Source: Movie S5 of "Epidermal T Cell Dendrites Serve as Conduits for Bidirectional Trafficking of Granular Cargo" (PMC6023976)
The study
The authors label intracellular granules of dendritic epidermal T cells (DETCs, γδ T cells with long projections) in the ear skin of living, anaesthetised mice, and use time-lapse confocal imaging and photobleaching to study granule behaviour in unwounded skin.

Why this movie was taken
It is one of the photobleaching experiments on granules labelled by anti-Vγ5 T cell receptor antibody. Healthy IL2p8-GFP mouse, antibody-AF647 injected into the ear skin 6 days earlier. Blue: DETC (GFP reporter); yellow: anti-TCR-AF647. The file opens with a text card; the white rectangle marked "photobleaching" shows the bleached area. The text describes bleaching apical dendrite ends; which cell part the rectangle covers is not certain from the frames. Each video frame is a temporal projection of a 376 s sequence. Clock in min:sec; scale bar 10 µm.

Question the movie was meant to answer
After part of the labelled cell is bleached, does the antibody signal in the bleached and unbleached areas change, and if so where and when?

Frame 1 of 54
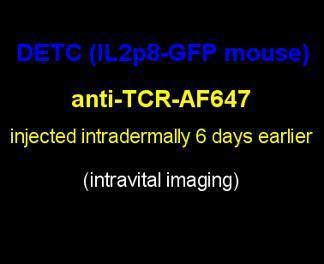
Dendritic epidermal T cells are resident γδ T cells that sit among the keratinocytes of mouse epidermis, carrying a nearly uniform Vγ5 receptor. From other work, their bodies stay largely in place while dendrites reach between keratinocytes; the apical ones end near the tight junctions of the outer living layers, where T cell receptors cluster and signal even in unwounded skin. Receptors on a T cell surface are normally internalised, then recycled or sent to lysosomes.

Here GFP fills the DETC and reports its shape, while AF647 marks anti-Vγ5 antibody and whatever receptor it bound. The opening card says the antibody was injected into the dermis 6 days earlier, so much of the label has probably been internalised into granules. AF647 could outlast the receptor it entered with, so its position need not equal that of intact receptor.

Bleaching destroys fluorescence without removing the granules. Signal returning to the bleached area would mean that labelled material moved in from elsewhere, perhaps with loss at the source; lasting darkness would suggest little exchange over the period filmed. Tissue drift could mimic either.

No cell is visible yet, only the card, so the starting distribution of granules remains unknown.

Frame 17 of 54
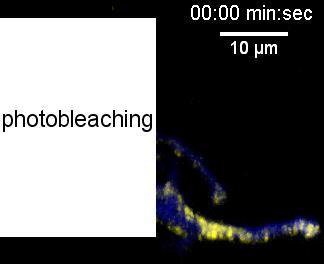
Before bleaching, the DETC carries antibody-labelled receptor material through the whole cell, but in discrete stores rather than as an even coat. The full cell is shown at 00:00 just before the rectangle covers part of it. GFP outlines a body with a neck leading to a branched dendrite and a long dendrite that leaves the field; on the other side are a thick dendrite and a thin one. AF647 is densest in two places flanking the body: the neck, and the base of the thick dendrite. It forms separate clumps along the thick shaft and gathers again at its end, about 16 µm from the base store, at the thin dendrite's tip, and in both arms of the branched dendrite. The wide GFP-filled body is labelled mainly at its edges, as expected if a nucleus excludes granules from its centre.

This patchiness fits antibody held in endosomes or lysosomes. In DETCs, receptors also cluster at the surface of apical dendrite tips (PMC8901436), so tip label may be of both kinds; depth is not shown here.

The rectangle, about 23 by 32 µm, then covers the branched dendrite, the visible part of the long dendrite, the neck, much of the body and the root of the thin dendrite. The thick dendrite, its base and the thin dendrite's outer part are left as the unbleached reference and a possible source of granules.

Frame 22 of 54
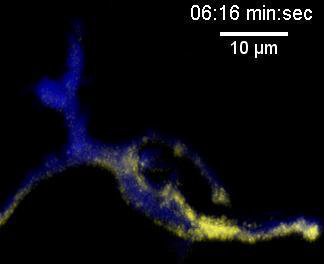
Bleaching has stripped most antibody signal from one side of the DETC while leaving its GFP almost intact. Against the 00:00 image, the branched dendrite has lost nearly 90% of its AF647 by 06:16, the neck about 60% and the long dendrite about half, whereas GFP in these parts falls by less than a fifth. Either the light spared GFP, or freely diffusing GFP refilled the area as granule-bound label could not. The branched dendrite was well labelled beforehand, so its emptiness is the bleach and not a naturally granule-poor process.

The loss is graded. Label is highest in the neck and body beside the unbleached side and lowest in the branched dendrite; in the long dendrite it rises again toward the edge of the field, beyond which that dendrite was outside the rectangle. This fits granules already entering from both unbleached neighbours within the summed 376 s, although incomplete bleaching could leave the same gradient.

The unbleached dendrites look brighter, but base, shaft and both tips all rise by about 1.3 to 1.5-fold while their shares of the unbleached label hardly change. A difference in display level or time summing would do this, so there is no clear net move of label to the tips. The thick shaft's separate clumps now run together, as they would if granules shuttled along it during the sum.

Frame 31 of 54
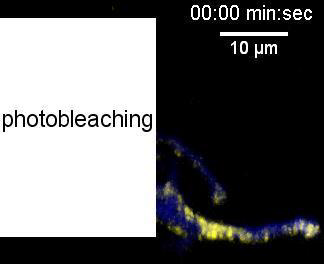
Over the next 25 minutes the DETC slowly brings labelled material back into part of the bleached area, while the label in its unbleached part is rearranged. From 06:16 to 31:20, AF647 in the branched dendrite rises at every time point, about threefold in all, with small bright spots visible by 18:48; the neck rises about 1.6-fold. Label in the unbleached thick shaft and tip stays level or falls slightly, so brightening of the whole image cannot account for the rise. Relative to that reference, roughly a quarter of what the branched dendrite lost has returned. The inner part of the long bleached dendrite gains nothing despite steady GFP. Refill is therefore selective, most simply by granules passing through the neck, though no single granule can be followed across it.

On the unbleached side, the dense store at the thick dendrite's base draws together and its centre moves about 3 µm toward the body; the adjoining side of the body fills while the outer part of the base thins. The body's GFP barely moves, so this is transport within the cell, probably along microtubules. In the thin dendrite, label fades from the shaft and concentrates at the tip, so traffic need not run one way. The branched dendrite's GFP end also recedes by about 4 µm, through retraction or by leaving the imaged depth; fading in the outer long dendrite goes with falling GFP and may likewise be a loss from view.

The return to 00:00, whole cell first and then rectangle, is a replay and not a reversal.

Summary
DETCs sit among keratinocytes and extend dendrites between them. In this DETC, labelled by anti-Vγ5 antibody 6 days earlier, AF647 lies in discrete stores, probably endosomes or lysosomes holding antibody with or without its receptor. At 00:00 the whole cell is labelled, most densely in the neck on one side of the body and at the base of a thick dendrite on the other, with clumps along dendrites and at their tips. Bleaching covers the branched dendrite, the visible part of a long dendrite, the neck and much of the body. By 06:16 the branched dendrite has lost nearly 90% of its AF647, the neck about 60% and the long dendrite about half, while GFP stays. Through 31:20 label climbs again in the neck and branched dendrite but not in the inner long dendrite. Meanwhile the dense store at the thick dendrite's base moves about 3 µm toward the body, and label in the thin dendrite concentrates at its tip. The cell stays in place, apart from the branched dendrite's end receding by about 4 µm. The file then replays the sequence.

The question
Yes, in both areas. In the bleached area, AF647 rises steadily from 06:16 to 31:20, about threefold in the branched dendrite and 1.6-fold in the neck. Measured against the unbleached thick shaft and tip, which do not rise, about a quarter and a third of the respective losses return, with no clear plateau. The inner long dendrite stays dark. The gradient from the neck fits supply from the unbleached side. In the unbleached area, the base store shifts toward the body from 12:32 onward, the adjoining side of the body fills and the outer base thins. The thin dendrite's shaft fades as its tip brightens.

Limits remain. The first image after bleaching sums 376 s, so residual label and early arrivals cannot be separated. Background speckle grows with time, and in a companion movie (Movie S7) an unbleached cell loses about half its AF647 over 30 min, so the display here was probably brightened and depletion of the source cannot be measured.

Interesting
1. One bleached dendrite refills and its neighbour does not, though both join the same neck. The cell may direct granules to particular dendrites, perhaps along different microtubule bundles. The difference is fairly clear, its cause a guess. Following single granules at the junction, with a microtubule reporter, would test it.

2. The dense base store compacts and moves toward the body while the neck and branched dendrite, on the far side, refill. It could be a lysosomal or recycling hub that releases granules through the body. The shift is fairly clear; the link to refilling is not, because summed images hide the route. Photoactivating label in the base store and watching for its arrival in the branched dendrite would decide; LAMP1 and Rab11 staining would identify the store.

3. The thin dendrite ends with little shaft label and a bright tip. Granules may be captured there, as expected at a lasting contact where receptors cluster, or the shaft may have left the imaged depth; GFP remaining in the shaft argues against that. Confidence is moderate to low. Depth-resolved imaging with a phosphotyrosine stain would show whether this tip is a signalling contact.

